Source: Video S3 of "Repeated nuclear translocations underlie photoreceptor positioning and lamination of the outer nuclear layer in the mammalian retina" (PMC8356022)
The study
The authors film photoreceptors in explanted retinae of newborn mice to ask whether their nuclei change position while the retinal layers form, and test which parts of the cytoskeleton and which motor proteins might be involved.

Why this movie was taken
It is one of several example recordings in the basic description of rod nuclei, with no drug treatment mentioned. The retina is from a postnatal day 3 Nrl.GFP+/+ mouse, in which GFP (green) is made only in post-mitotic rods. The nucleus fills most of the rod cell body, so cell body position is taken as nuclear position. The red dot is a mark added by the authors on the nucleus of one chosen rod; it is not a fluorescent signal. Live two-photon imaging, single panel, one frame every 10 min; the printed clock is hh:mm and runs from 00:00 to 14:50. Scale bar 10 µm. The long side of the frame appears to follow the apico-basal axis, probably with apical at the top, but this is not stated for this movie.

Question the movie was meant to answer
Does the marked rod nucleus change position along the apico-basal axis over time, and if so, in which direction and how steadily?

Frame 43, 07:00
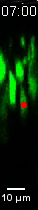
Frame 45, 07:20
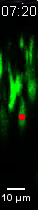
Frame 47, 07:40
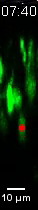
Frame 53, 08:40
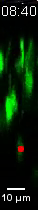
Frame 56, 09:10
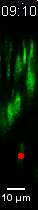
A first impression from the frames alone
A committed rod carries its nucleus far below its labelled neighbours, stays there for hours and only partly returns. Seen: after 07:00 the marked nucleus passes the adjoining rods. It reaches about 65 µm below its start near 10:50, rises several µm after 12:10, and still ends about 50 µm deeper than it began. The apical limit of GFP starts and ends at nearly the same level. Known: mature rod nuclei lie in the outer nuclear layer, close to where rods are born. Inference: young rods may overshoot widely and need later apical returns to stay in their layer. This rod could be in a normal deep excursion whose return has just begun, or on its way to misplacement or death. The return recovers only a fraction of the descent, so the outcome is open.

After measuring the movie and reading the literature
Young rod nucleus dives deep, partly comes back
One newborn rod cell in a cultured mouse retina lets its nucleus sink about 55 µm into the tissue over 11 hours and then rise roughly 8 µm, which is the slow sinking that the paper itself describes and appears to illustrate with this same cell.

What cannot be settled comes first: this movie does not show what becomes of the cell, what moves it, or which layer it reaches.

What is seen is one marked rod whose nucleus goes far below its labelled neighbours. It descends in steps: a quick early fall, a plateau to about 03:20, a second step and plateau to about 07:00, then a sustained descent past the deepest neighbouring soma near 07:20-07:40. The largest excursion is 65 µm at 10:50 and the final displacement 50 µm, as the first reader said. Measured from the apical limit, the nucleus goes from about 18 to 74 µm and ends near 66 µm. About 30% of the apparent return is shared by the tissue.

The mark very probably stays on one cell. A soma lies at the dot in 90 of 90 frames and no step exceeds 5 µm. Its dimming looks like signal loss with depth, since it brightens again as it rises, though no death marker was used.

That young rods go wide and rely on later apical returns to stay in their layer is the thesis of the source paper. This is its example of basally directed movement, and Fig S1C appears to print the first ten hours of this cell. Plotted P3 rods reach about 95 µm, and rapid returns start from as deep as 108 µm. In the other untreated single-cell movies, 2 of 3 marked rods began below 70 µm and both came back to about 20 µm; the third never went deep. The authors chose these examples, so they show that return is possible, not how often it happens. Since they estimate a rapid apical move at least once every 50 h, four hours without one is unremarkable.

Some measurements pull the other way. No other untreated single-cell movie (0 of 3) descends as far, and Fig 1G has only one basal event near 48 µm. Some deep tracks in Figs 1E and 4D never return in their recordings. The late rise, at most 6.7 µm in 30 min, is not the rapid jump of 37-44 µm seen in Videos S2 and S5. Misplacement or death of this cell therefore stays open.

Two words go too far. 'Committed' is untested, and 'overshoot' assumes a layer boundary that does not yet exist at P3. What is left as new is a small, slow rise in one cell. The observation is real and correctly measured, and it is already in the source paper.

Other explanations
1. Rod on its way to misplacement or death. For: no full return by 14:50; some plotted deep tracks do not return in their recordings; the paper cites Young 1984 for possible death of displaced cells. Against: no fragmentation or continued fading seen, and it brightens as it rises; 2 of 2 deep rods in mmc3 and mmc6 returned, but these were selected examples. No death marker, so not excluded; about 0.10.
2. Mark passed to a different cell. For: the connecting process is rarely visible in this thin strip, and the mark passes brighter neighbours at 06:40-07:40. Against: a soma at the dot in 90 of 90 frames and no step above 5.0 µm, visual check. A swap during the crossing cannot be wholly excluded without the 3D stack; about 0.05.
3. Tissue drift or focus. Explains about 3 of the 11 µm apparent return and a few µm of wander, not the roughly 55 µm descent, which the apical edge and neighbours do not share. Contributes but is not the main cause.
4. The deepest level is still within the forming outer layer. Not testable: at P3 the outer and inner layers are not yet separated; the adult basal ONL limit (about 60 µm in Fig 1E) is only a reference line.

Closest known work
PMC8356022 (source, opened): the same behaviour, apparently the same cell, and the same proposed role for apical returns. Left as new: only an undescribed rise of about 8 µm in the last hours of one cell, part of it tissue shift. PMC3465324 (opened, passages): mouse cone nuclei are scattered through the developing ONL at P4-P11 and must move apically, needing LINC complexes; rods were unaffected; fixed tissue, no live track. PMC2791877 (abstract only): zebrafish progenitor nuclei move stochastically with brief apical returns; progenitors, not rods. PMC7951903 (abstract only): dynein heavy chain deletion makes postnatal mouse photoreceptors degenerate; no tracks seen in the abstract. Young 1984 and Sarin 2018, cited by the source for displaced young rods, were not opened.

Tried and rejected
Cell swap: soma-at-dot test in 90 of 90 frames and step sizes; no switch found. Drift: apical edge at four thresholds plus two neighbour somata; removes about 3 µm of the return, does not explain the descent. My first apical-edge estimate was unstable around frames 5-7 and 41-44 and was replaced. Death or bleaching: brightness against depth, no consistent fading, but few frames at 66-70 µm. Fast basal subgroup: one hour at 0.32 µm/min (uncorrected) in one cell is at the low edge of the rapid-apical speed range; not enough to contradict the paper. Searches for the zebrafish bidirectional photoreceptor work and for Sarin 2018 did not retrieve them, so their overlap is unchecked.

